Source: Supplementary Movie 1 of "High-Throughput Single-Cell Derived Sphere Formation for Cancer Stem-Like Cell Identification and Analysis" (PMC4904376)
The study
The authors build a PDMS microfluidic chip with 1,024 microchambers in which single cancer cells are isolated and cultured in suspension, to test which of them form spheres and to analyse the cells of those spheres.

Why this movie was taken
It is part of the basic description of how cells are loaded into the chip. It shows one microchamber, with no cell in it at the start, while MDA-MB-231 human breast cancer cells are loaded by gravity flow (liquid height difference between inlet and outlet, no pump). Each chamber has two fluidic paths, a central path and a serpentine path; the central path has a narrow opening, 10 µm by 15 µm by design. The chamber is given as 120 µm by 200 µm. The image is greyscale and no fluorescent marker is mentioned for this movie. Single panel; the black side bands are padding. Frame interval and playback speed are not stated, and there is no printed clock or scale bar.

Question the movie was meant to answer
When a cell enters an empty chamber with the flow, which path does it follow and what becomes of it?

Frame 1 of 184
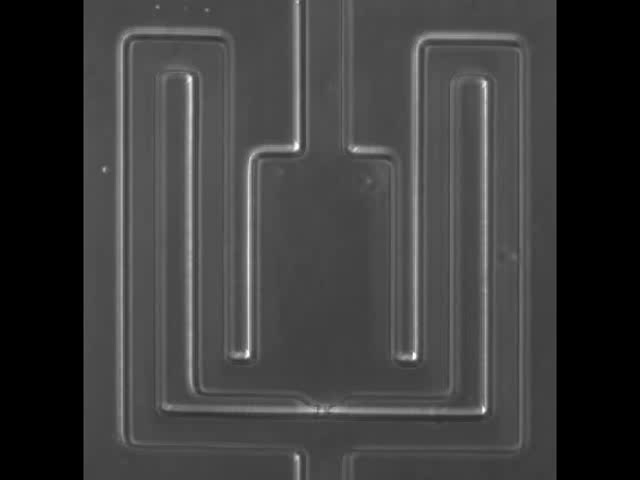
MDA-MB-231 cells, from an aggressive triple-negative breast cancer line, are about to be sorted one per chamber by their own size. Detached from a dish, such cells round up as their cortical actomyosin pulls them toward a sphere, typically about 15 µm or more across in other work. The single-cell start matters because a sphere that later grows in suspension can then be traced to one founder able to survive without attachment, a property linked to stem-like cancer cells.

The chamber gives the medium two ways out: straight through the narrow central opening at its base, or through the long serpentine arms folded along both sides, which rejoin below the opening. The short path probably carries much of the flow while open, so an arriving cell should be drawn to it. At 10 by 15 µm the opening is tighter than a rounded cell, which should plug it unless the cortex and nucleus deform enough to squeeze through. A plug would then divert flow, and later cells, into the serpentine.

At present no cell-sized body lies in the entry channel, chamber, arms or opening, so the trap is unoccupied and both paths appear clear. Flow itself cannot be seen without a cell to carry.

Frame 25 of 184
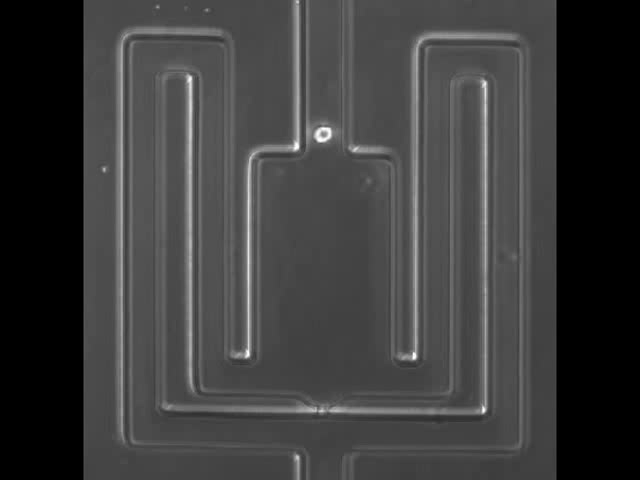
A single MDA-MB-231 cell is now being carried down the entry channel to the chamber mouth, which gives the first visible evidence of flow. It moves as a passenger: its drift along the middle of the channel, with no protrusions or wall contact, fits drag from the medium rather than crawling. The recording refreshes the cell's position every three to four frames, and each refresh carries it almost the same distance, about 18 to 19 µm, or somewhat more than one cell length. That regular pace points to a steady gravity-driven flow in a channel of constant width, with no pulsing.

The cell is compact and slightly oval, with a bright refractile rim typical of detached, rounded cells; that fits an intact membrane but does not prove viability. Its long axis changes tilt as it travels, probably because shear turns it. Scaled to the stated chamber size, it is roughly 15 µm across, wider than the 10 µm side of the opening, so it should have to deform to pass. Its choice of path still lies ahead.

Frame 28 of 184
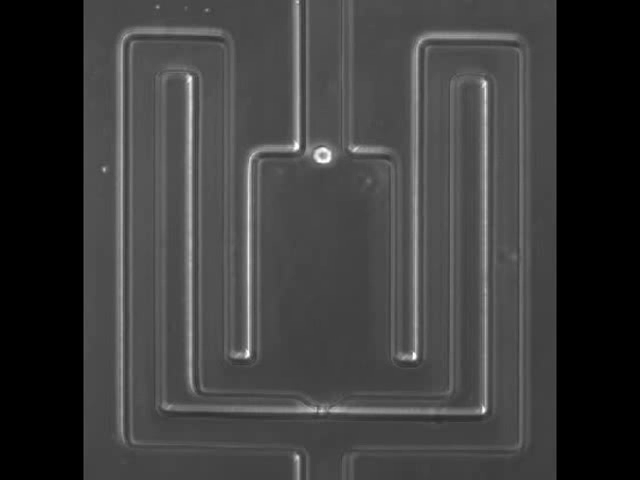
The MDA-MB-231 cell is crossing from the entry channel into the chamber, still carried passively on the midline. It has advanced about one cell diameter, to the level of the chamber's upper corners, without veering toward either side wall. In slow, laminar flow a suspended cell largely keeps to its streamline, so this central position probably favours the direct route to the narrow opening. That opening and the serpentine arms remain empty, so the choice is not yet made.

The cell's outline now looks rounder than its earlier tilted oval. A slightly elongated body turning in the flow is the likeliest reason, though a small focus change could contribute; there is no sign of squeezing, as the mouth is about twice the cell's width.

This advance of about 17 µm is slightly shorter than the 18 to 19 µm the cell covered per refresh inside the channel. The difference is small, but it comes just where the medium meets the wider chamber and can begin to spread.

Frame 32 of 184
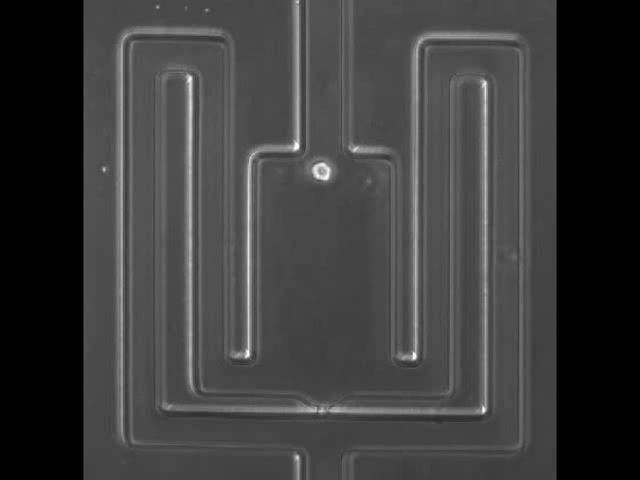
The MDA-MB-231 cell has now left the entry channel and lies wholly inside the chamber, still carried along the midline toward the narrow opening, and it is slowing. It has moved a little less than one cell diameter, roughly 13 µm using the stated chamber size, against 17 µm in the step before and 18 to 19 µm in the channel, with almost no sideways drift. The chamber is over three times wider than the channel, so if depth is similar, the same flow spreads out and its average speed should fall. The cell's shrinking steps at the mouth fit that, as the narrow jet from the channel widens around it.

Although the flow spreads, the cell does not veer toward the corners. The serpentine entrances lie near the chamber base, so a central course here does not yet commit it to either path.

Its outline has become slightly angular and tilted again, with no wall touching it. Continued turning of an uneven cell is likeliest; a small cortical bulge is possible but unresolved here.

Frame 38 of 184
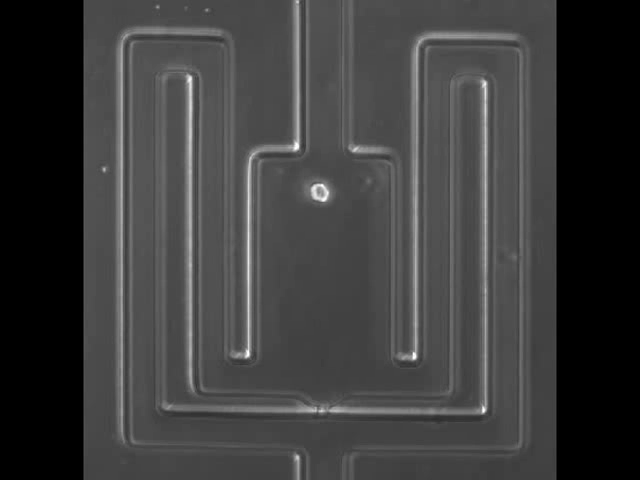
The MDA-MB-231 cell keeps slowing sharply as the medium around it spreads across the wider chamber. It covers about 18 µm, slightly more than one cell diameter, but in two refreshes of about 10 and then 8 µm, against 13 µm just before and 18 to 19 µm in the channel. It has thus lost more than half its channel speed within about 30 µm of the mouth. A midline cell leaves the fast core of a narrow stream and enters a broad, flatter one, so it should slow at least as much as the average flow. Sticking is unlikely, because the cell shows no spreading and keeps moving straight, with only about 2 µm of sideways drift.

The cell's slightly elongated, angular outline keeps nearly the same tilt through the later part of this interval. Shear is weakest near the middle of a channel and should fall further where the flow spreads, so there is probably less torque to turn it. That supports the earlier view that its changing outline came from rotation. Its rim remains continuous, with no resolved bleb or protrusion.

Roughly 140 µm still separate the cell from the level where the serpentine arms open, so its path remains undecided.

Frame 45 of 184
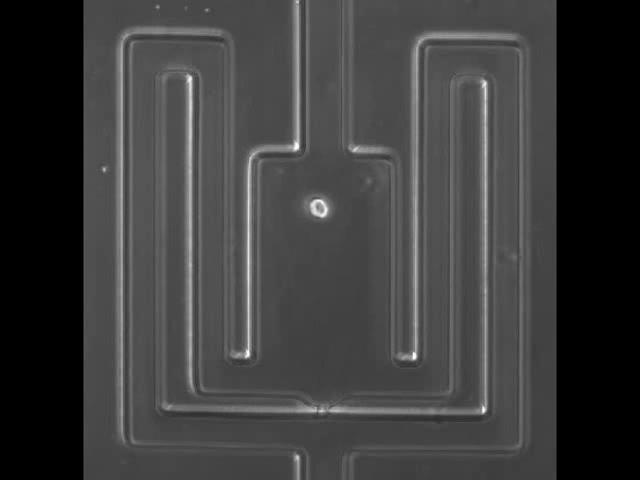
The medium is still carrying the MDA-MB-231 cell down the chamber midline, about 13 µm farther, a little less than one cell diameter, and its slowing continues more gently. It drifts sideways by less than 1 µm and stays within about 4 µm of the opening's axis, so its streamline still points toward the central path. Its two steps are each between 6 and 7 µm, after 10 and 8 µm before and 18 to 19 µm in the channel, so it now travels at about a third of its channel speed. That is close to what the widening from channel to chamber predicts, which makes the spreading flow the simplest cause. Settling toward the slower fluid near the floor could add a little.

The cell keeps its tilt, but its angular outline has smoothed into an oval with a continuous rim. That weakens the idea of a lasting cortical bulge; slight rotation or refocusing is likelier. The serpentine entrances remain about 130 µm ahead.

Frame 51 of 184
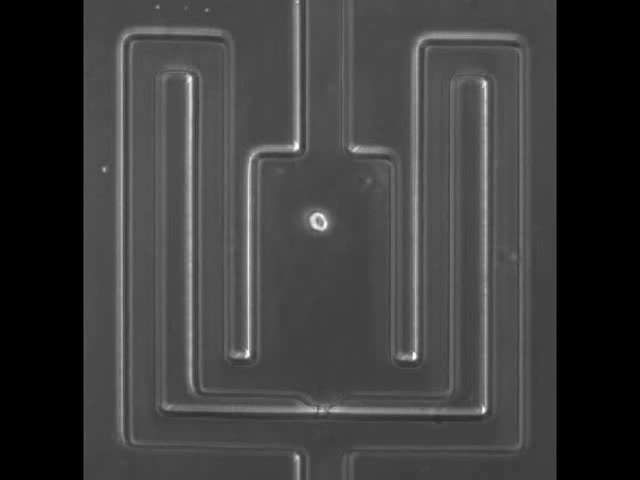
The flow continues to carry the MDA-MB-231 cell down the chamber, about 11 µm or somewhat under one cell diameter farther, and its slowing is now tailing off. Its two steps are a little under 6 and a little over 5 µm, each slightly shorter than the step before. This fits a cell nearing the end of the region where the stream from the channel spreads out; beyond it, a steady cross-section should give a steady speed. The cell's sharp, bright rim looks much the same, so it has probably not sunk far toward the floor, although a modest change in height could go unseen.

The cell shows no measurable sideways drift and keeps its tilt, so the medium on its two sides is probably moving at similar speeds, leaving little torque to turn it. It does not arrest or spread as an attaching cell would. The serpentine entrances remain almost 120 µm ahead.

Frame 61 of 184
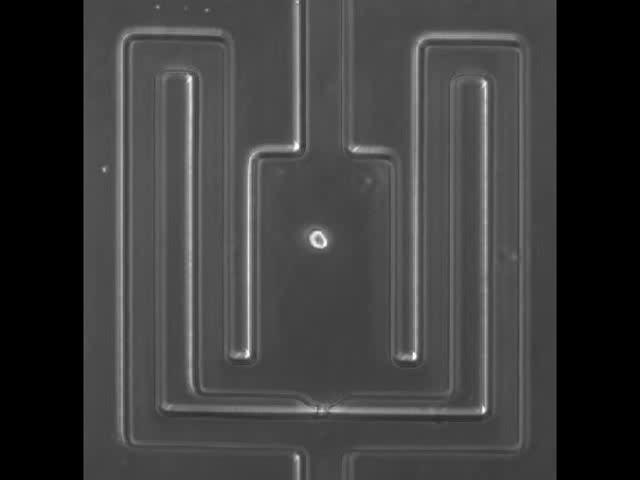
The medium keeps carrying the MDA-MB-231 cell along the chamber midline, about 15 µm or one cell diameter farther, and the cell is settling to a steady pace. It advances in three nearly equal steps of just under 5 µm, only slightly shorter than the one before and about a quarter of its steps in the entry channel. The chamber is a little over three times as wide as the channel, and a midline cell there rides the fastest part of the stream, so a fourfold drop is about what spreading flow alone should give. Settling toward the floor is not needed to explain it, and the cell's similarly sharp rim gives no support for a large change in height.

The cell holds its tilt and compact shape, with no visible sideways drift, protrusion or spreading, so nothing suggests adhesion. It remains about 4 µm off the opening's axis. The serpentine entrances are still roughly 105 µm ahead, leaving its path undecided.

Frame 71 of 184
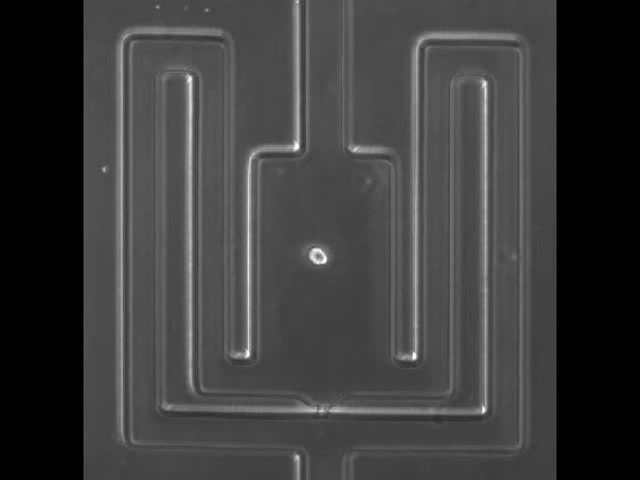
The medium carries the MDA-MB-231 cell about another 14 µm along the chamber midline, and the slowing suggested earlier has largely levelled off. It again advances in three steps, each near 5 µm; the last may be slightly shorter, but the difference is close to measurement error. A nearly steady pace fits steady drag in a chamber of constant width, and argues against rapid settling toward the slower fluid at the floor.

The cell still shows no clear sideways drift, but this says little about how the flow divides ahead. The serpentine arms mirror each other, so any outflow through them should draw on both sides about equally and leave a midline cell centred.

The cell's long axis held its tilt for most of the interval, then turned slightly across the flow, probably under weak shear. The rim stays continuous, without a resolved protrusion or spreading. About 90 µm still separate the cell from the serpentine entrances.

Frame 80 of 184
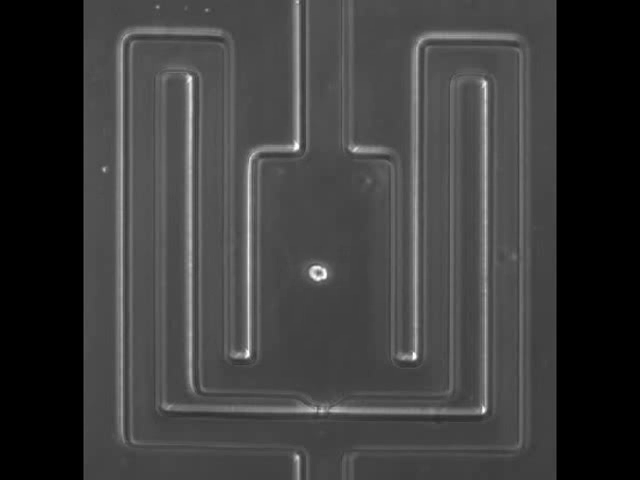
The medium now carries the MDA-MB-231 cell at a steady pace, about 14 µm (one cell diameter) farther in three matching steps of just under 5 µm. The possible shortening of the last step noted earlier has not continued, so there is no visible sign that the cell is settling into slow fluid, sticking to the floor or losing its driving flow. It shows no measurable sideways drift.

The cell's long axis keeps turning gradually across the flow, as expected for a slightly elongated body in weak shear. Its rim also becomes more uneven, with small lobes around a darker centre. A new face coming into view as it rotates is the likeliest reason, but small cortical blebs, where the membrane lifts from the actin cortex, are possible. Detached cells often bleb in other work, and these lobes are too small to tell apart here.

About 75 µm remain before the serpentine entrances, so the path is still undecided.

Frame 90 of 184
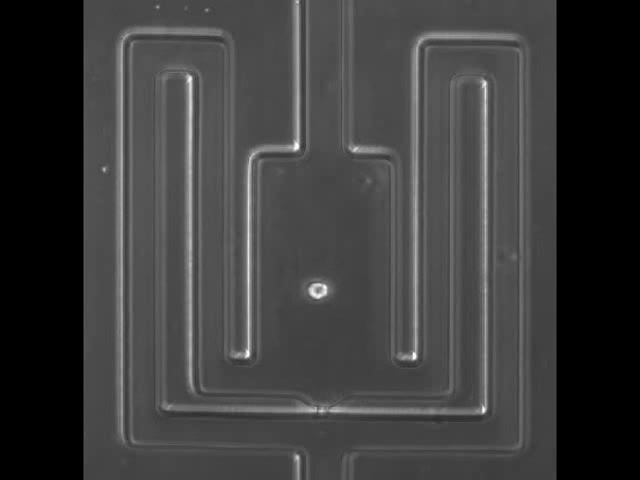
The medium keeps carrying the MDA-MB-231 cell toward the chamber base at an unchanged pace, another 14 µm or so in three matching steps, with no measurable sideways drift. The cell does not yet speed up. That fits its position: fluid should gather speed only as it converges close to an outlet, and the narrow opening is still almost 100 µm ahead, with the serpentine entrances about 60 µm away.

The cell's long axis completes its slow turn and then stays nearly square across the flow, probably still under weak shear. The small lobes on its rim become less distinct as it turns, which favours a changing view of an uneven surface over persistent blebs, although blebs that retracted cannot be excluded. Even its shorter axis, roughly 13 µm, exceeds the opening's 10 µm side, so turning alone should not spare it from deforming if it takes the central path.

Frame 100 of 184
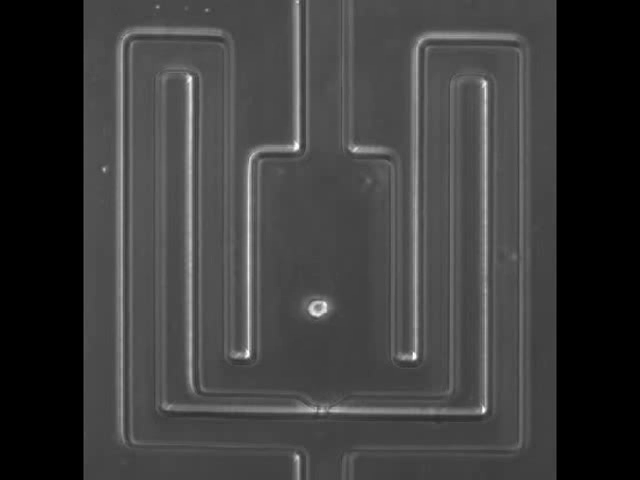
The MDA-MB-231 cell keeps its rounded form as the medium carries it another 14 to 15 µm, in three matching steps, with no measurable sideways drift. Viscous drag in open fluid is probably far too weak to stretch it: in other rounded cells, contractile actomyosin keeps the cortex under tension, and substantial deformation usually takes high shear or a tight constriction. Here the outline shifts slightly without lengthening along the flow.

The cell's long axis tips again late in the interval, so the crosswise orientation noted earlier was not a stable end point. A slow, continuing tumble under weak shear is likeliest. The bright, uneven rim persists around a darker centre, with no growing bleb.

The steady pace gives no sign yet that converging flow at the outlets reaches the cell. The serpentine entrances are roughly 45 µm ahead and the opening about 85 µm, so its path remains undecided.

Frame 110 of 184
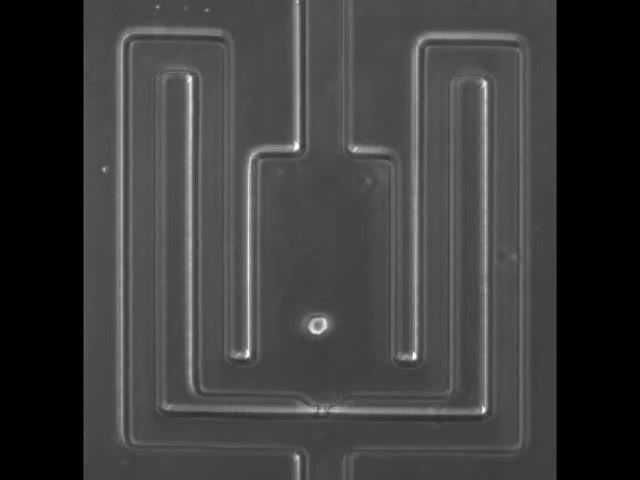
The medium still carries the MDA-MB-231 cell along the midline at an unchanged pace, another 14 µm or so in three matching steps of just under 5 µm, with no measurable sideways drift. The serpentine entrances are now only about 30 µm ahead and the opening about 70 µm. Just ahead, the side walls end and the space widens, so fluid on the midline should slow if much of it leaves through the arms, and pick up again near the opening if the central path draws strongly. The cell shows neither change yet, so how the flow divides remains unknown.

The cell keeps its tilt, while its rim looks smoother and its dark centre clearer. A little more rotation or a slight change in height against the focal plane is likeliest. The lack of persistent lobes further weakens the idea of sustained blebbing, and the cell shows no spreading or stretching as it nears the outlets.

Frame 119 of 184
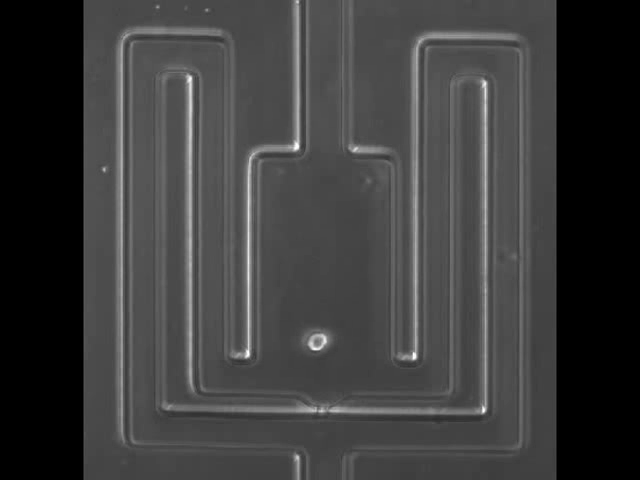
The medium carries the MDA-MB-231 cell almost to the level of the serpentine entrances with no clear change of course or pace. It covers another 13 to 14 µm in three nearly matching steps, the last perhaps slightly shorter but within measurement error, and drifts sideways by less than 1 µm. The side walls now end under 20 µm ahead, close enough that strong outflow into the arms should begin to slow the midline fluid. The steady pace therefore gives no sign that the arms dominate, but a pull from the central opening, about 55 µm away, could offset such slowing.

The cell's angular outline becomes a smoother, tilted oval, most simply through slight rotation. It remains compact with a continuous rim, so its cortex probably still resists the weak forces of open flow. The cell touches no wall, and its path is not yet decided.

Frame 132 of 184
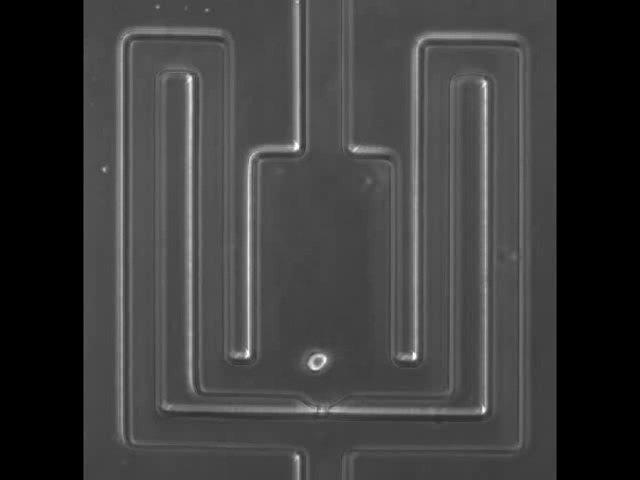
The medium has brought the MDA-MB-231 cell level with the ends of the side walls, where the serpentine arms begin to open, and the cell may be slowing. It advances about 16 µm in four similar steps of roughly 4 µm, after steps of 4.5 to 5 µm. The difference is near the measurement limit, but it appears where fluid could first spread sideways, so some medium may be leaving through the arms. Settling toward the floor or a small drop in flow is also possible, though the rim stays similarly sharp.

The cell shows no measurable sideways drift and remains 3 to 4 µm off the opening's axis. Its streamline therefore still leads toward the opening, about 40 µm ahead, which makes the central path more likely without settling it.

The cell stays compact and holds its tilt. Its oval looks slightly more pronounced, probably through small rotation, since it touches no wall that could squeeze it.

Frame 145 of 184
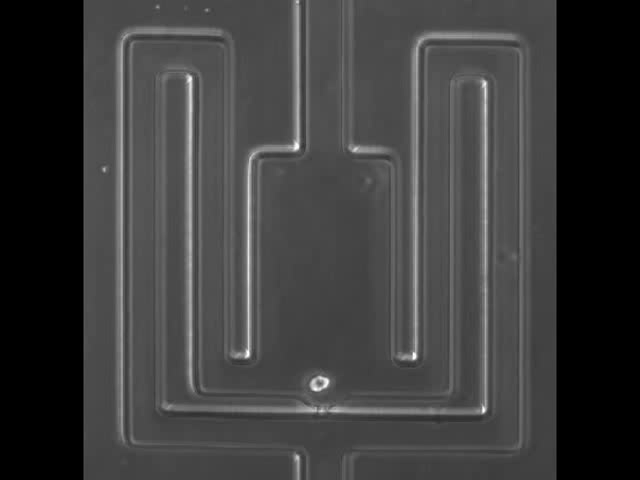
The medium is now drawing the MDA-MB-231 cell into the central path. After passing the ends of the side walls, the cell turns toward neither serpentine arm. Instead it advances about 18 µm and drifts roughly 2 µm sideways toward the opening's axis, halving its offset. Its steps grow from about 4 to 5 µm, so the slight slowing noted earlier did not last. The change in pace is near the measurement limit, but together with the inward drift it fits fluid converging on the opening, which would mean the central path is open and carrying flow.

The cell's outline becomes more angular and its long axis tips across the flow. Converging flow would tend to stretch it along its course, so rotation is likelier than deformation. It remains compact and still wider than the 10 µm side. Its leading edge has reached the funnel's edge, with the opening about 22 µm from its centre, so whether its cortex and nucleus will yield or block there is not yet tested.

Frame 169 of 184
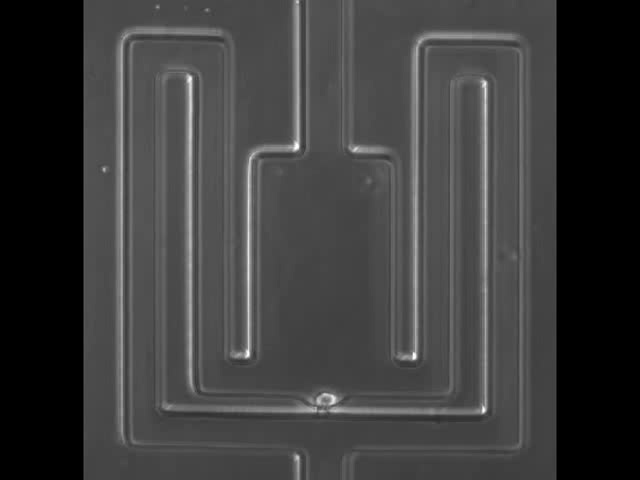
The MDA-MB-231 cell has taken the central path and lodged in its funnel, so this chamber now holds one cell. Just before it stops, it is pulled in: one step covers about 9 µm, nearly twice the last step in the open chamber. That sharp gain in speed is what fluid converging on an open outlet should produce, so the central path was carrying flow. The next step is about half as long, and a final movement of under 1 µm, by about frame 155, seats the cell. In all it moves about 12 to 14 µm forward and 5 µm or so sideways, slightly across the opening's axis. It then holds still much longer than the gaps between its earlier steps, so this is a real arrest rather than repeated frames.

The body remains upstream of the 10 µm opening, wider than that side, with no visible tongue beyond it. Its cortex and nucleus probably resist the pressure across the constriction, which gravity flow should keep low. Its long axis has turned square across the funnel, but its width there, roughly 16 µm, is no greater than its length in open flow. Flattening is therefore not shown, and the funnel wall may hide its leading edge. The sudden stop at the narrowing favours mechanical trapping over adhesion.

The plug should now raise the central path's resistance and divert medium into the serpentine, but no second cell reveals that flow.

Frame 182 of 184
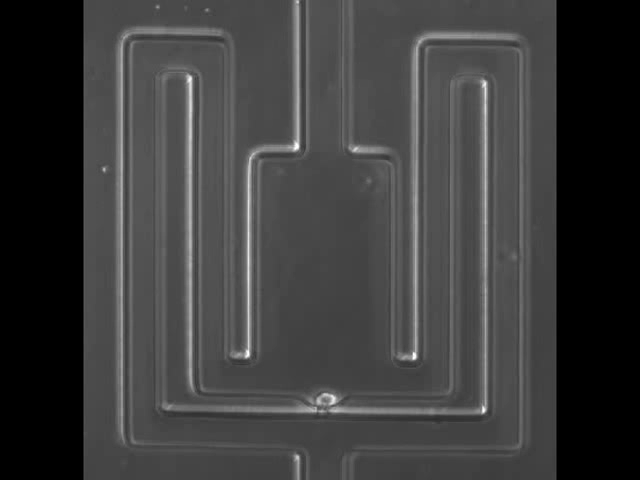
The MDA-MB-231 cell stays trapped at the mouth of the central path, with no visible change in position or shape. It neither creeps into the 10 µm opening nor drifts back, so forward pressure and its resistance to deformation are probably in balance. In micropipette experiments, rounded cells flow into a narrow bore only above a threshold pressure set largely by cortical tension. The cell here is probably below that threshold, helped by the serpentine, which can carry medium around the plug and limit the pressure across it. Slower creep or later escape remains possible after this short hold.

The cell's rim stays continuous, with no resolved bleb, though this does not establish viability. For this one cell, the movie's answer is clear: it followed the central path and was captured. No second cell arrives, so diversion into the serpentine remains untested, as does the cell's ability to form a sphere.

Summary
The chamber uses a cell's size and stiffness to capture it: medium can leave through a narrow central opening or two serpentine arms, and a rounded cell wider than the opening should plug it. Only frame numbers give timing. The chamber is empty at frame 1. One MDA-MB-231 cell, about 15 µm across, drifts down the entry channel at a steady pace by frame 25 and is wholly inside the chamber by frame 32. There it slows about fourfold by about frame 55, as expected where the stream spreads into a chamber over three times wider. The medium then carries it down the midline at a nearly constant pace while it slowly turns, with no spreading or crawling to suggest adhesion. It reaches the serpentine entrances around frame 132, slowing only slightly, and by frame 145 it turns inward. By frame 149 it roughly doubles its speed, as fluid converging on an open outlet should make it do. It is seated in the funnel by about frame 155 and stays there through frame 182. Its cortex and nucleus probably resist the low gravity-driven pressure. The plug should divert medium into the serpentine, but nothing in this movie reveals that flow.

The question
The cell follows the central path and is captured at its narrow opening. It passes the serpentine entrances without turning into either arm (frames 119 to 145), accelerates into the funnel, and stops by about frame 155. At frame 182 its body still sits upstream of the opening, with no visible tongue through it. The movie answers the question clearly for this one cell: central path, then trapping. It answers the wider principle only partly, because one cell cannot show how often capture succeeds, and the hold is too short to exclude later escape. No second cell arrives here. In the study's companion movie, a cell meeting an occupied site slows strongly near the base, goes round the trapped cell and leaves by a serpentine arm, while the trapped cell stays in place; that supports the diversion this movie cannot show. Viability and sphere formation remain untested.

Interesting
First, the trap may select for mechanical properties. The cell stops without visible creep, yet MDA-MB-231 cells of about 18 µm were pushed into 10 µm wide constrictions in about 10 ms under pumped flow (PMC10786721), so the low driving pressure is probably part of the trap. Smaller or softer cells might still slip through, and soft tumour cells sorted on a chip were more tumorigenic than stiff ones (PMC7809788). Arrest is certain, selection speculative. Comparing the size, deformability and sphere-forming rate of trapped and escaped cells, with and without blebbistatin, would test it.

Second, the cell crosses the opening's axis as it enters the funnel and settles about 2 to 3 µm beyond it, with its long axis across the funnel. The seal may be uneven and leave a leak. I am moderately sure of the offset; flattening is not shown, because the cell is no wider there than it was long in open flow, and the funnel wall may hide an edge. Tracer beads and confocal imaging of a membrane dye would show both.

Third, small rim lobes are clearest around frame 80 and fade by frame 110, while the cell's pointed end swings round together with its long axis. That favours a stable uneven shape turning in weak shear; brief blebbing is less likely, although some MDA-MB-231 cells bleb spontaneously in culture (PMC9016622). Fast imaging with membrane and actin labels plus a viability dye would separate these.

